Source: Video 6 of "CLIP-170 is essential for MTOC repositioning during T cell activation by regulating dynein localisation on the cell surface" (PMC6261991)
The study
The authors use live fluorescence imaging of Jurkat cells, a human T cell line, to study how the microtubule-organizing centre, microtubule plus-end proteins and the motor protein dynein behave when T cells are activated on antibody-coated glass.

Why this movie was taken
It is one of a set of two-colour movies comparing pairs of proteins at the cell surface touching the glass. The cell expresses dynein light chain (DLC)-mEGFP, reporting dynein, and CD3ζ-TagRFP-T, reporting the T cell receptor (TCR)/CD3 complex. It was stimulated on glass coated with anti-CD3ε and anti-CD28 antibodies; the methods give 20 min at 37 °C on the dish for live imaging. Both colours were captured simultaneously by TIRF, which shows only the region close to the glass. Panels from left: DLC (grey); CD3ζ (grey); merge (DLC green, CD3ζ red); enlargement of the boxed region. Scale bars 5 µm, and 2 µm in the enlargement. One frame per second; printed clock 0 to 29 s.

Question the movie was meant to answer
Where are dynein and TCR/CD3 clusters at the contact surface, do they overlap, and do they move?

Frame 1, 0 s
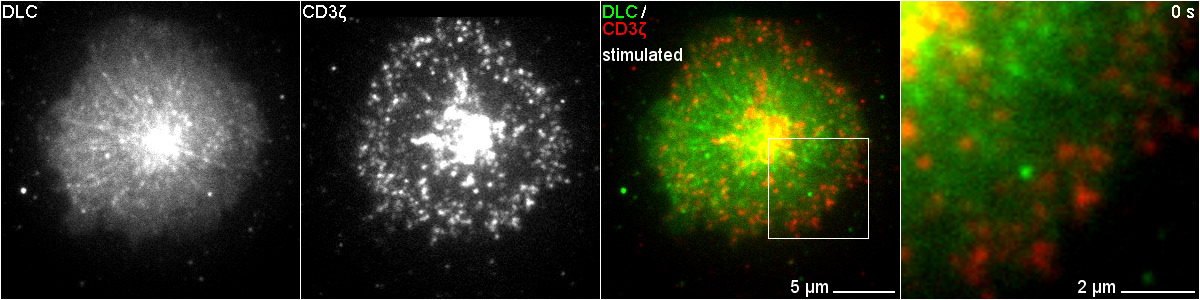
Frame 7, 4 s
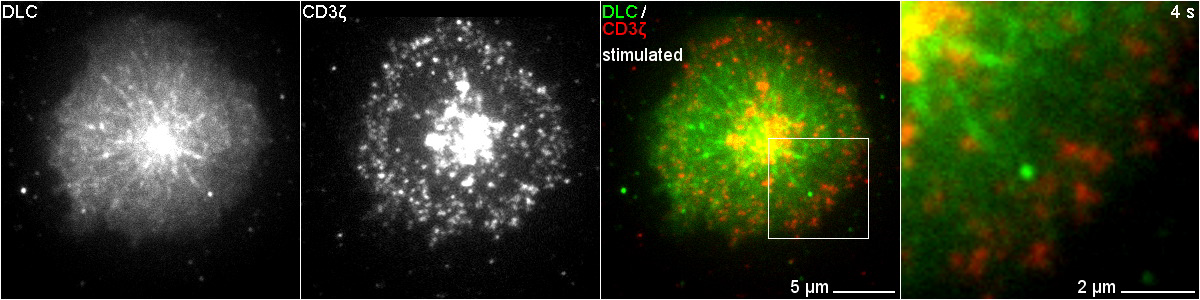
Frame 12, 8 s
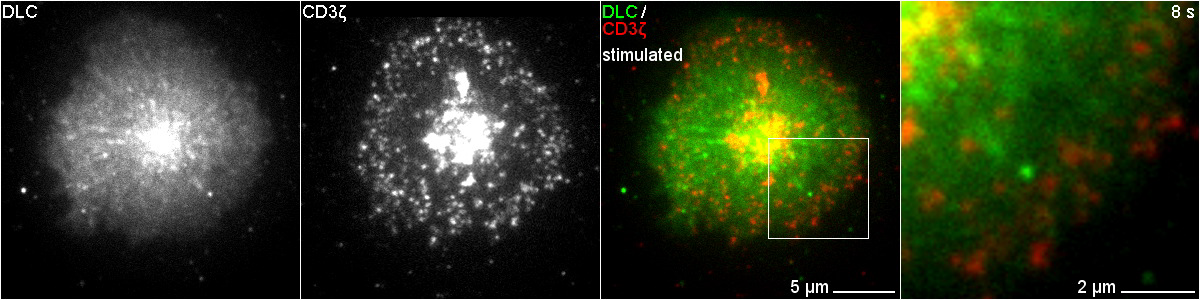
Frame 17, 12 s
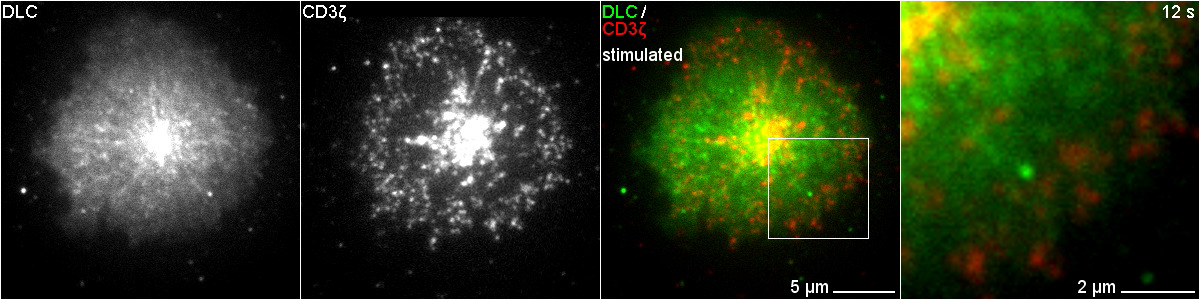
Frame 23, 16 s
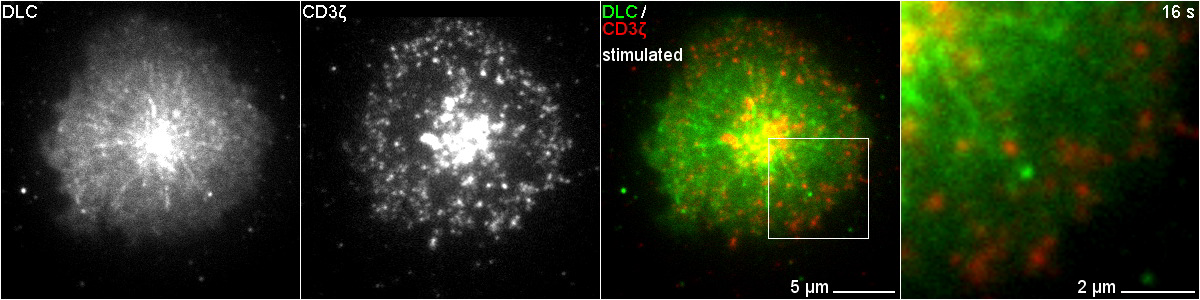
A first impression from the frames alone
One CD3ζ arm extends and retracts repeatedly along the same axis, then appears to detach and stretch along a new axis. Seen: the arm is long and pointed at 0-2 s, rounded and short at 3-7 s, long and thin again at 9-12 s, beaded at 12-13 s and compact at 15 s. From about 20-21 s it looks separate from the central mass. The detached body then stretches obliquely at 22-24 s, is rounder at 25-26 s and stretches again at 27-29 s. The notes report single steps, not the repeats, the apparent fission or the axis change. Inference: outward pull and recoil may compete on one endosomal compartment, by opposing motors or by a growing tip and membrane tension, with fission freeing it to engage another track. A few cycles do not establish a period, and the neck may only have left the TIRF layer.

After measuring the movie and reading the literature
A receptor-filled arm stretches, recoils, and stretches again
In one activated T cell, one arm filled with the receptor protein CD3ζ pulled in, shot out along the same line and pulled in again within about 15 seconds, while its apparent later break from the central mass can be explained by fading of the dye against a fixed display scale.

At the contact surface of this activated Jurkat cell, one arm of CD3ζ projects leftward from the bright central mass. Up to about 15 s it moves as the first reader described. The tip withdraws about 1.2 µm, stays in as a rounded bulb, runs out about 1.8 µm along the same line and withdraws again. Peak one-second rates are 0.6-0.75 µm/s outward and about 0.8 µm/s inward; the outward mean over 4 s is 0.45 µm/s. Drift and repeated frames cannot produce this, and peripheral sharpness is steady meanwhile. It is one arm in one cell, with one outward run and two retractions. It was not seen in the one other CD3ζ movie, whose central arms look static by eye; my numerical comparisons of the two movies did not discriminate.

The second half of the story is not supported. At a fixed level in the less clipped merge panel, the body is already a distinct object at 0 s. The signal fades by 30%. Corrected for that, the bridge keeps its height; at two bleach-matched levels it joins body and centre in 30 of 30 frames, whereas at a fixed level it parts for good from 18 s. At higher matched levels the join is broken early as well as late. The uncorrected bridge-to-peak ratio does fall (0.65 to 0.47), and sharpness dips after 20 s. With clipped peaks and haze, neither fission nor connection is proven. The tilt is real but begins at 15-16 s, before the supposed break, and the late stretches are slight.

What causes the motion is untested: there is no tubulin or organelle marker, inhibitor, unsaturated data or deeper view. The reading I favour is a CD3ζ-rich compartment near the MTOC, probably internal, drawn along a microtubule and then recoiling or being hauled back. A dynein streak ahead of the retracted tip is the strongest of 180 directions, but it was chosen after the fact. Peak speeds exceed the paper's plus-end tracking (0.28 µm/s) and weak dynein movement (0.054 µm/s). Box signal is roughly kept, with a 10% dip at first retraction, so tilting out of the TIRF layer remains open.

Fig. 4f shows the extended arm without comment, and Fig. 4h gives non-colocalised CD3ζ only an immobile class. Mobile TCRζ endosomes and TCRζ tubules in Jurkat cells are known. What is left is a single instance of same-axis re-extension, plus a caution that a gap opening in a fading, saturated movie is not fission.

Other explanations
Rivals for the motion (with the 55% above these sum to 100%):
1. Constant-length arm rocking in and out of the TIRF layer, about 20%. For: one depth, one-second jumps, the 10% signal drop at first retraction. Against: the bulb widens as the arm shortens; sharpness of peripheral spots is stable from 0 to 17 s (20.2-21.0), which excludes whole-field focus change, not local tilt.
2. Plasma-membrane tubular invagination carrying TCR, about 10%. For: TCRζ in GRAF1 tubules in Jurkat cells. No surface marker here.
3. Riding a growing microtubule tip, about 10%. Against: peak 0.75 and mean 0.45 µm/s versus 0.28 ± 0.07 in the paper; one run only, so not excluded.
4. Something else, about 5%.
Separate question, is the body part of the mass? 
- Distinct neighbouring organelle throughout, about 35%: distinct peak at 0 s. 
- Joined throughout, about 45%: bridge persists, but haze may supply it. 
- True fission near 20 s, about 10%: for it, falling raw bridge/peak ratio; against it, constant corrected bridge. Peripheral sharpness also falls about 10% at 20-26 s, so a slight focus change may add to the gap.
- Undecided, about 10%.
Drift and duplicated frames are excluded as the cause of the tip motion.

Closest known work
Nearest: PMC5913236 (opened, passages). Internalised TCRζ in Jurkat cells enters a mobile, long-lived flotillin-positive vesicle network; flotillin vesicles are cited as relying on microtubules. Same: moving TCRζ compartments. Left as new: one large arm re-extending on one axis, seen once.
PMC6912536 (opened, passages): TCRζ in GRAF1 tubules in Jurkat cells on anti-CD3/CD28, including TIRF. Differs: plasma-membrane tubules promoted by Cdc42-Q61L; repeated retraction not seen in the passages.
PMC6763463 (opened, passages): Rab5-Rab11 TCR recycling; calls T cell cytoplasm unfavourable for endocytic tubules and says motors power membrane elongation.
PMC2714578 (opened, passages): SNX-retromer tubules linked to dynactin, with longitudinal force proposed to aid fission, non-T cells.
PMC4021352 (opened, passages): dynein and kinesin set carrier shape and tension in ER-to-Golgi carriers.
PMC8265274 (opened, passages): review of endosomal tubules, motors and actin in T cells.
PMC7916135 (opened, passages): TIRF of LAT vesicles; CD3ζ uses another route.
PMC10662051 (abstract opening only): purified opposing motors give vesicle reversals.

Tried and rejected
Watershed segmentation for length, angle and intensity leaked into the central mass before 14 s; used only at 10 and 13 s, where the mask was compact. Tip-DLC cross-correlation: near zero or weak at most lags, strongest (-0.59) at the edge of the tested range; post hoc and not used. Radial-edge range: large ranges in Video 5 too (up to 46 px, versus 26 on this arm), from flicker of the connected outline; does not discriminate. Bright-mask overlap after 5 s: the same in both movies (0.66-0.74 and 0.67-0.74), so no evidence from it that Video 6 is more mobile. Whole-mass component analysis: always merged arm and centre. Late fixed-box intensity (23-29 s) rises to 144 under bleach correction because the body is clipped and does not visibly fade; not interpreted. Left-side CD3ζ signal rises at 10-13 s because that region includes the arm tip, so it is not used as a focus check.

